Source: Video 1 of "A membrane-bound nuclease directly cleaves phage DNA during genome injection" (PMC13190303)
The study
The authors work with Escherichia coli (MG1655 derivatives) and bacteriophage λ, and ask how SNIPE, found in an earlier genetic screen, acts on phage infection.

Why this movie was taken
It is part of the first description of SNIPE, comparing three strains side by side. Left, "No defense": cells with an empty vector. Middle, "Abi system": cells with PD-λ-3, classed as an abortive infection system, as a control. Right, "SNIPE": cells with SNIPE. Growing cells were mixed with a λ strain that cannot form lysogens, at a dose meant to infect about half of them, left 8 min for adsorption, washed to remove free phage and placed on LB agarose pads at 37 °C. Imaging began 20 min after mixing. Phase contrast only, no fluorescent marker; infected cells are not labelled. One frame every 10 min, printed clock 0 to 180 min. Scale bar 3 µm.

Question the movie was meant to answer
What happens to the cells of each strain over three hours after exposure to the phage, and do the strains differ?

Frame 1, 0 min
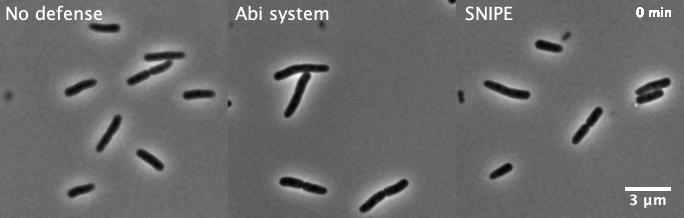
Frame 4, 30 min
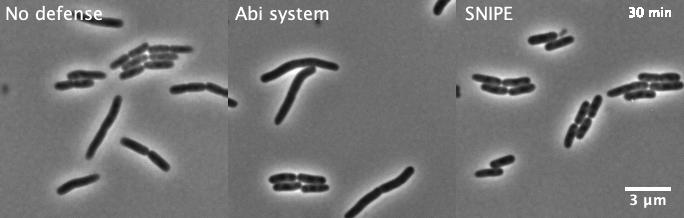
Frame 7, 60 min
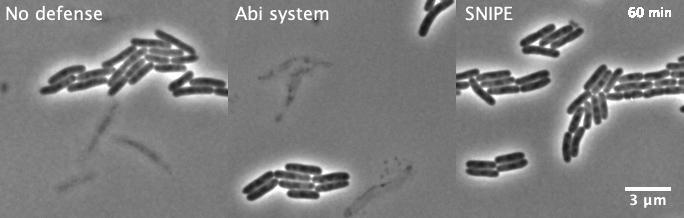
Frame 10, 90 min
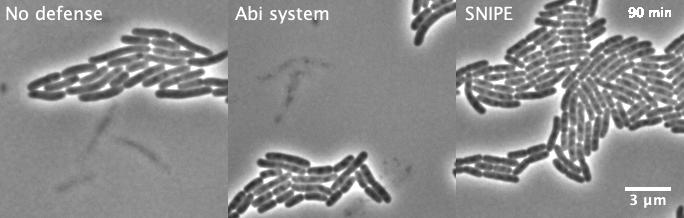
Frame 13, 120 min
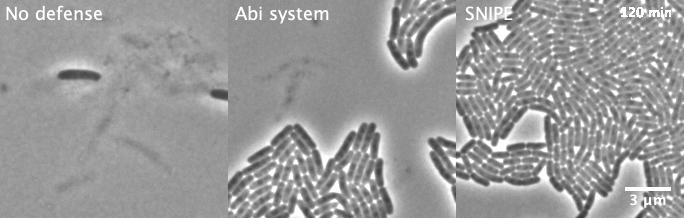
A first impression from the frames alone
Abi cells and first-wave undefended cells leave different kinds of remnant. Seen: first-wave no-defense cells leave faint, smooth, rod-shaped ghosts, while Abi filaments leave ragged trails with dark granules and scattered specks. Both appear in the same time window. Inference: the envelope may fail differently, for example through partial holin/endolysin action, disruption by the defense itself, or retained condensed contents. The remnant shape could then mark abortive death without a label. The cells also differ in length, and only three fully visible Abi founders contribute.

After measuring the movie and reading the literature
Burst-cell debris looks grainier in one strain
In one field of view, three virus-killed cells carrying an abortive defence left grainier debris than three undefended cells that burst at about the same time, but with so few cells of unequal length, and with speckled debris also left by undefended cells that burst later, the cause cannot be told.

At the end of its cycle λ breaks the host envelope and a pale remnant stays behind. The first reader saw smooth rod-like remnants from undefended cells and ragged, grainy ones from cells with the abortive system PD-λ-3.

The difference is in the pixels, for few cells. At frame 7, 3 of 3 measured Abi remnants are grainier than 3 of 3 first-wave no-defense ghosts: 3.3-4.0% against 1.8-2.5% of background, blank agar about 1%. Moving the drawn axes hardly matters, and blurring the sharper Abi panel by one pixel narrows the gap without closing it. Abi debris is grainy when first seen; first-wave no-defense ghosts remain smooth to the end. A cruder first metric overlapped between strains. Clear off-axis scatter belongs to one of the three Abi remnants.

What it means is open. The needed tests, namely length-matched cells, a second Abi field, and envelope or DNA markers with phage yield, cannot be run on these files.

The specificity evidence is mixed. Undefended second-wave cells leave a speckled block, and one late undefended rod is about twice as textured as first-wave ghosts in the same frame (2.56 against 1.31-1.34), though still below Abi. In Video 3, without Abi, none of five usable isolated ghosts matches the Abi remnants when new (relative graininess 0.16-0.29 against 0.39-0.51); one empty-vector ghost reaches 0.43 later. That weakens my earlier reading of Video 3 as a counterexample, and leaves an Abi effect possible. But Video 3 is heat-induced and of higher contrast, so it is not a matched control.

The cells also differ: the isolated Abi filament is about 63 px long at frame 1, undefended founders that lyse first 29-45 px, and two of the three Abi cells touch. Length alone does not sort them, since a 69 px undefended remnant is smooth and a 65 px Abi one is grainy; that undefended one came from a nearly divided pair.

The paper says only that PD-λ-3 cells lyse without a second round; Figure 1a shows the remnants without comment. The nearest work opened, PMC10865782, reports that λ ghosts are mostly rod-shaped and that their shape follows how the cell burst. What remains new is the look of three remnants.

Verdict: a real difference in one field, cause untested. Ordinary variation is my best guess (60%), an Abi-specific failure about one in five. Low interest until many length-matched cells are imaged in one focal plane.

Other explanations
1. PD-λ-3 changes how the cell fails (altered holin/endolysin timing, membrane damage, retained contents), about 20%. For: 3 of 3 Abi above 3 of 3 ND; 0 of 5 isolated non-Abi ghosts in Video 3 match Abi when new. Against: one field, unequal length, two of three touching; speckled ND second-wave debris. No mechanism tested.
2. Blur, focus or display only, about 12%. For: ND softer; blur narrows the gap. Against: 1 px blur does not close it; off-axis specks; ND panel resolves speckled debris later. True defocus was not simulated.
3. Stages of one decay sampled at different delays, about 8%. For: one Video 3 empty-vector ghost becomes relatively grainier over time (0.26 to 0.43). Against: Abi debris is grainy when first seen, and ND first-wave ghosts remain smooth to frame 19. Frames are 10 min apart, so fast stages are unseen.

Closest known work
PMC10865782 (opened in passages) is nearest: λ lysogens of MG1655 burst mostly at a pole, leave non-refractile rod-shaped ghosts, and ghost morphology correlates with lysis morphology. Same: smooth ND ghosts fit this, and ghost shape varies. Differs: no defence system, no granule comparison. Left as new: only the grainier look of three Abi remnants, cause unknown.
PMC9519451 (opened in passages): the screen that found PD systems; Abi classed by growth at different phage doses; no lysis microscopy of PD-λ-3 in passages read.
PMC9113562 (not opened, abstract start): abortive infection of Mycobacterium by phage D29 with membrane blebbing; other host and phage.
Seven searches gave no comparison of λ debris between Abi and undefended cells.

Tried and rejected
First metric overlapped between strains because it scored ridge and end tapering as texture; replaced by axial band-pass with blanks. This choice was made after seeing the data.
I first judged Video 3 a clear counterexample from a check. Re-measuring weakened that: the SN a axis in a check passed close to the printed SNIPE label (9.78; label-free part 4.2-5.4), and values relative to contrast in new ghosts lie below Abi. The SN d axis in a check ran into a neighbouring cell and is discarded.
Automatic focus check missed nearly all Abi cells; redone. Video 2 judged by eye only.

